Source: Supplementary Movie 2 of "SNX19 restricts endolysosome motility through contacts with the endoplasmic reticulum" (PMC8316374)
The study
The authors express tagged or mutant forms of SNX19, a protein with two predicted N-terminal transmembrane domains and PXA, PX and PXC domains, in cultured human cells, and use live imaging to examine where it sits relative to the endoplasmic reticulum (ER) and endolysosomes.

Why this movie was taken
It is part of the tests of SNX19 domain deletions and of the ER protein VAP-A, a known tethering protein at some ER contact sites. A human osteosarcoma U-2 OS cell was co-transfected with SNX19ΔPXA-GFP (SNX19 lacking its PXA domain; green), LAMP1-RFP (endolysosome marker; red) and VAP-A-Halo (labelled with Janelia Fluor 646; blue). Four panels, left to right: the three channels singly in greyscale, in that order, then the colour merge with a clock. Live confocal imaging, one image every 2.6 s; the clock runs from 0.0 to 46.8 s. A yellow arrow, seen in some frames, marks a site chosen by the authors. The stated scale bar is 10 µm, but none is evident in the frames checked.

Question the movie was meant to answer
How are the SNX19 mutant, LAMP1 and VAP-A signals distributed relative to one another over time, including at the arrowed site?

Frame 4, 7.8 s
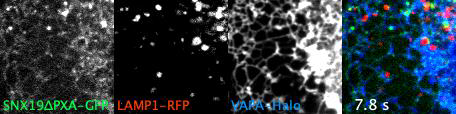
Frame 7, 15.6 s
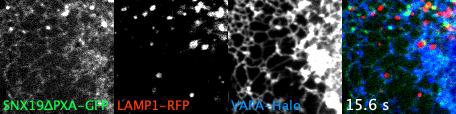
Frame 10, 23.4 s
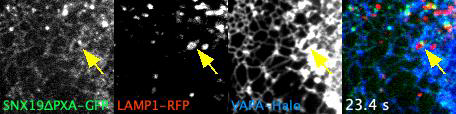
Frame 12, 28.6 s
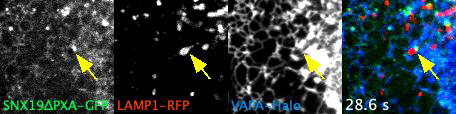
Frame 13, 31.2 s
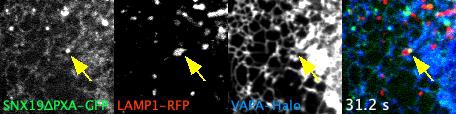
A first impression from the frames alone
The mutant-marked pole is set about 20 s before the run and becomes the rear, opposite the leading tubule. Seen: the mutant is already biased to one side by 5.2 s. The run from 26.0 s goes the other way, the leading LAMP1 process forms at the other pole, and the spot holds its offset even during the stall at about 39.0-41.6 s, so it is not simply dragged behind or offset by sequential channel capture. Inference: the organelle may be polarised, with an ER-linked domain at one pole and a motor-engaged domain at the other, so contact position could predict or bias direction. Rival: the contact faces the dense ER, and the organelle leaves the dense ER, so geometry alone could give this alignment. It is a single organelle.

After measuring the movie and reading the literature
ER-contact spot trails one moving organelle
In one cell, one endolysosome travelled outward with its ER-tether patch at the rear; the patch leaned that way early, but the organelle was already creeping in the same direction, so the movie does not show that patch position sets or predicts direction.

First, what is missing. The claim that contact position predicts direction needs many runs, true reversals, and labelled microtubules and motors. Movie 2 offers one scorable run in one organelle. The only reversal available, in wild-type Movie 1, went against the claim.

The trailing patch is real in that one run. Between frames 10 and 15 the LAMP1 body moves 26 px toward -149 degrees with the SNX19 mutant patch at 35 degrees, almost exactly behind. It keeps a 2.6 px offset in the stall. The organelle's shadow in GFP and VAP-A matches the LAMP1 body to about 1-2 px, and drift is small, so channel delay does not explain it.

The early history is less tidy. In frames 1-7 GFP is an uneven ring with two lobes. Its mean direction, about 44 degrees in frames 3-7, exceeds that of random positions in the same ER (p=0.002, one of four uncorrected windows); frames 1-3 alone do not (p=0.20). A single arc forms in frames 8-10 and a compact spot at frame 11, while its signal nearly doubles. An early lean is likely; a settled pole is not seen.

Nor does the lean clearly precede motion. The body is already creeping from frame 3, covering 7.9 px by frame 10 toward -146 degrees, the later heading. LAMP1 processes appear at both ends, including the patch-bearing end; the organelle looks stretched along one line.

In Movie 1 the spot lies behind in 20 of 26 overlapping fast windows, in front in 3 (one inward excursion), and at the side in 3. Its offset is the same outward and inward (1.89 v 1.84 px; 17 and 4 steps). That meets the first reader's refutation rule. It also counts against simple drag, my preferred reading. Misregistration in that movie cannot be excluded; its GFP profile shows no shadow with which to check.

The best reading, untested, is an ER tether that resists a motor and stays or gathers at the rear. It agrees with the paper's conclusion that SNX19 contacts restrict motility (Fig. 6f-h) and its one-sided hypertether patch facing ER (Fig. 4b). Chance or geometry is a serious rival: a random angle would fall this close about 7% of the time.

The paper shows this contact but, where I looked, does not relate its angle to direction. Supplementary Fig. 3b, the same contact, could not be displayed. Nearest published ideas are ER hitchhiking on motile lysosomes (PMC8302662) and dynein clustering on phagosomes (PMC4752818). What remains new is one descriptive case.

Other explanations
1. Geometry or chance (about 25%): the patch formed where ER touched the organelle and happened to lie behind. FOR: n=1; a random angle falls within 13 deg of the rear about 7% of the time, within 30 deg about 17%; Movie 1 spot keeps its side whatever the direction. AGAINST the first reader's version (patch faces dense ER): before the run the large-scale VAP-A gradient points to -55 to -17 deg while the spot is near 44 deg; they agree only for much of the run (VAP-A is clipped and partly arrow-masked).
2. Pre-set polarity biasing direction, the first reader's inference (about 10%). FOR: early mean GFP angle (44 deg, frames 3-7) is 13 deg from the later rear axis. AGAINST: creep in the same heading is simultaneous; no compact pole until frames 8-11; Movie 1 spot led without relocating, which is the first reader's own refuter, though that offset is unvalidated and the protein is wild type.
3. Channel timing or misregistration (about 5% for Movie 2). AGAINST: offset persists in the stall, shadows coincide, uneven ring before the run. Open for Movie 1: offset (1.8, -0.4) px, SD about 0.3, constant throughout, also visible in Fig. 1e.

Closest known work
PMC8316374 (source; opened), the nearest: same movie, one-sided patches, restricted motility; no orientation or timing analysis.
PMC8302662 (opened by keyword): neuronal ER-lysosome contacts, lysosomes moving along ER tubules, fission, ER hitchhiking on motile lysosomes. Same: ER contact persists on a moving lysosome. Differs: no front/rear angle in the passages read.
PMC4752818 (opened by keyword): dynein clusters in lipid microdomains on maturing phagosomes and drives rapid transport. Same: a local motor domain. Differs: other organelle, no ER contact.
PMC7371716 (opened; no match for rear, trailing or motile).
PMC4930482 and PMC10356898 (abstracts only, not opened): RNF26 holding endosomes near the nucleus; protrudin contacts promoting outward transport.
Left as new: only one descriptive case of a SNX19 mutant patch condensing at the rear as movement develops. Ten searches found no paper testing contact angle against direction; two relevant titles searched for were not in the index, so absence is weak evidence.

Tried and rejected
Sequential-capture offset: rejected for Movie 2. Stage drift: rejected. Early GFP bias as mere ER texture: unlikely for frames 3-7, not excluded for frames 1-3; nearby VAP-A asymmetry pointed to 114-129 deg in frames 1-5, unlike GFP. Backward step at frames 15-16 as a reversal: 1.3 px, too small. More runs in Movie 2: automated tracking gave none scorable beyond the arrowed one; crowded pairings ambiguous. Registration check in Movie 1 by an organelle shadow: GFP profile showed none, so uninformative. Micron scaling of Movie 2: no visible bar, pixels used; Movie 1 bar is 38 px for 10 um.

